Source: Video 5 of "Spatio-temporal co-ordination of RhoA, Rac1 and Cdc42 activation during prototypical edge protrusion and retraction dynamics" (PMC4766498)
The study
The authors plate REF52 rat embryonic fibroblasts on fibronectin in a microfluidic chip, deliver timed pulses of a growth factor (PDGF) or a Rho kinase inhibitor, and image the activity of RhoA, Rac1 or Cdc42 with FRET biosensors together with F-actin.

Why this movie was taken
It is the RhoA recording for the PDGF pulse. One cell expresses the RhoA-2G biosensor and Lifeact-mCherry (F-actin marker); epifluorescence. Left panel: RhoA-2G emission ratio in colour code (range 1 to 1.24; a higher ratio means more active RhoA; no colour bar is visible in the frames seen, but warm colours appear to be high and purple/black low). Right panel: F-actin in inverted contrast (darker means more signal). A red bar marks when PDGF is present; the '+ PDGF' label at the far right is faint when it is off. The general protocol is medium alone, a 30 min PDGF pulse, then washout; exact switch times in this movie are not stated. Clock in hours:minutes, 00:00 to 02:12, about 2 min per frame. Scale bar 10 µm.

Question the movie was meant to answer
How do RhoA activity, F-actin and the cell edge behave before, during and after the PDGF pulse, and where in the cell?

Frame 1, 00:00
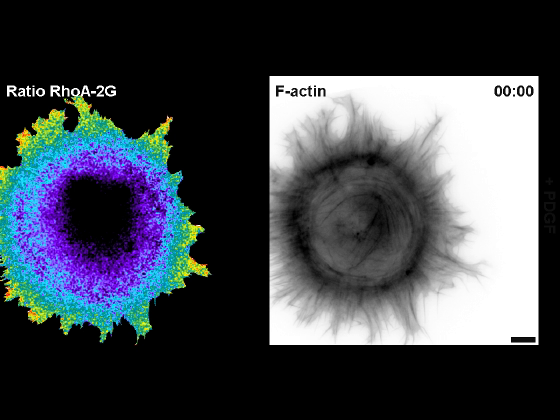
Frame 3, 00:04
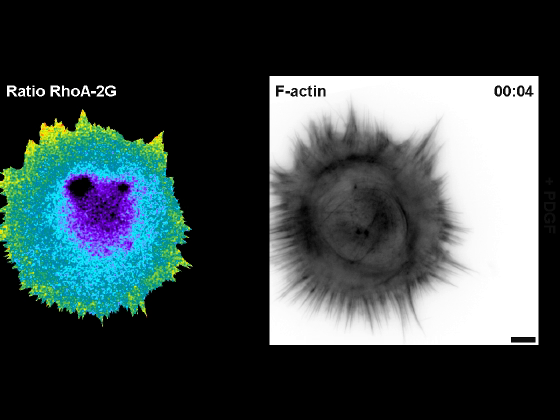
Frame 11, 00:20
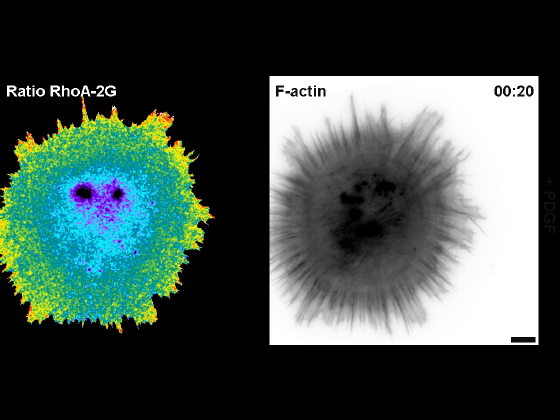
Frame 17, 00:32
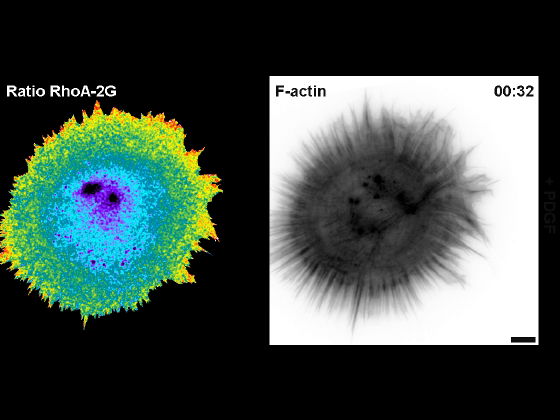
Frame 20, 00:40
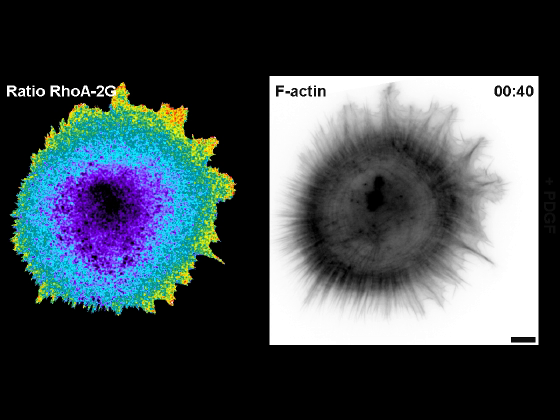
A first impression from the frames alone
Actin clumps may follow retraction and slack membrane rather than PDGF itself. Seen: dense central actin appears by 00:10 after initial withdrawal, shrinks as the cell respreads to about 00:28, gathers again at 00:38-00:40 as margins draw in, disappears during rapid spreading by 00:58, and returns at 01:46, when post-washout withdrawal ends. Known: lowered membrane tension can favour ruffling and bulk endocytosis. Inference: surplus membrane after retraction may permit dorsal or macropinocytic actin structures, and spreading may suppress them by raising tension. This accounts for the events before PDGF, which suppression by PDGF alone does not. Against it, central clumps persist during the respreading of 02:04-02:12.

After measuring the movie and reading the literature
Actin clumps do not simply track cell retraction
In this one cell, dense actin clumps near the centre are mostly present when the cell is small and gone when it spreads, but none of three other measured cells showed that link across its recording, and in one of them clumps grew while the cell was spreading under a Rho kinase inhibitor.

Cause is untested here: no tension probe, uptake, z-information, area confinement or mock pulse exists in these movies. What can be tested is whether clump content follows footprint.

Fibroblasts often build dense actin away from their edges: ventral foci, dorsal ruffles or actin around forming endocytic vesicles. The first reader proposed that such clumps follow retraction because surplus membrane lowers tension, and that spreading, not PDGF itself, removes them.

The sequence is largely real (four of five described episodes). In the first 8 min the footprint shrinks 11%, and clump area rises about tenfold to a peak at 00:10. Clumps decline as the cell respreads, are gone by 00:58 under PDGF, and return at 01:46-01:48 when withdrawal reaches its minimum. Clump area and footprint are inversely related overall (rho -0.85; -0.91 with a 4 min lag), and also off and on drug separately. One item fails: at 00:38-00:40 area is rising, and existing blobs merge without a rise in total.

The explanation does worse. The largest retraction (23%, 01:30-01:44) brings no clumps until it ends, and at similar footprint clump area varies from 15 to 1805 pixels. The correlation rests on three or four slow events in one cell.

Across measured movies the whole-recording inverse relation holds in 1 of 4, S5 only. In S8 (Y-27632) clumps appear at constant footprint just before the drug bar, grow about 14-fold while the cell spreads, and collapse by 6 min after the bar goes off while the cell is still large. Against my reading, S8 clumps halve late in the pulse as spreading continues, S7 is inverse during PDGF (rho -0.73), and S1 looks like S5 by eye. S6 and S7 scores are contaminated by diffuse perinuclear signal. Y-27632 may itself lower tension, so tension is not excluded; only footprint as a general predictor is contradicted, by one clear cell.

My reading, an inference at about 50%, is episodic edge-independent actin assembly. PDGF drawing actin to the edge, and retraction in this particular cell, remain live rivals.

The paper shows these structures, most clearly in Fig. 5A, but the text I read does not mention them. Spontaneous ventral actin spots and waves are known (PMC3206032), as are Rac1/Arp2/3 actin bursts after stretch release (PMC10569792). Little new biology is established. The useful next test is clump growth under Rho kinase inhibition in more cells, with dextran uptake, a tension probe and area-confined cells.

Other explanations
(A) Retraction and slack membrane (the reader's idea), about 20% as a cause in this cell, lower as a general rule. FOR: frames 1-6; clumps later than area by about 4 min; return at the area minimum; clearance on spreading; S7 inverse on PDGF; S1 by eye. AGAINST: S8 grows clumps while spreading; no clumps during 23% shrinkage until it ends (a lag could explain part of this); 15 to 1805 px at similar area. Y-27632 may itself lower tension, so tension is untested; only footprint as a general predictor is contradicted.
(B) PDGF draws actin or Rac-Arp2/3 to the edge, about 20%. FOR: 306 to 0 px in 10 min of PDGF in S5 (frames 23-28), spots fade in S1, whole-cell Lifeact falls on PDGF (Fig. 1F). AGAINST: loss by 00:28 needs no PDGF; clump area was already falling before the bar (466 to 296 px, frames 20-22); in S7 central signal first rises at PDGF onset; in S6 it rises and is not cleared; blotches in S3 disappear before PDGF.
(C) Saturation, focus or cell rounding, about 10% for the early central mass. FOR: saturated, thick centre, epifluorescence. AGAINST: bounded clumps that split and move beside sharp radial fibres.
(D) The biosensor's dark holes: rejected, positions mostly do not coincide and holes persist when clumps are absent.

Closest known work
Nearest opened: PMC3206032 (passages): spontaneous ventral F-actin spots and waves, independent of the edge, in U2OS (60% of cells) and other lines on fibronectin, lifetime over 1 min. Same: spontaneous edge-independent actin. Differs: TIRF, no PDGF or footprint comparison in the passages read.
PMC10569792 (opened, passages): releasing stretch in fibroblasts leaves ~500 nm membrane spots and triggers a Rac1/Arp2/3 actin burst; its introduction says lower tension raises endocytosis. Same: surplus membrane then actin. Differs: imposed strain, much smaller structures.
PMC4289068 and PMC5481797 (abstracts only): circular dorsal ruffles as recurring actin waves. PMC4900667 (abstract only): tension limits actin in neutrophils through PLD2-mTORC2. PMC6925243 (abstract only): FBP17-caveolae tension pathway.
Left as new: only the timing of multi-µm clumps against footprint and drug pulses, one cell per condition.

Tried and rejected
First segmentation gave no output. A second, with a wide-median background, scored arcs as clumps during PDGF (up to about 2000 px when none are seen) and was discarded, then replaced by a deeper interior mask plus saturation. The top-hat score still picks up arcs during PDGF (up to 334 px), so conclusions use saturated area. For S6 and S7 the score mixes puncta with perinuclear darkening and is weak. S3 is half a cell; S1 is colour-coded and judged by eye. S2, S4, S9 and S10 not opened (limit of five).

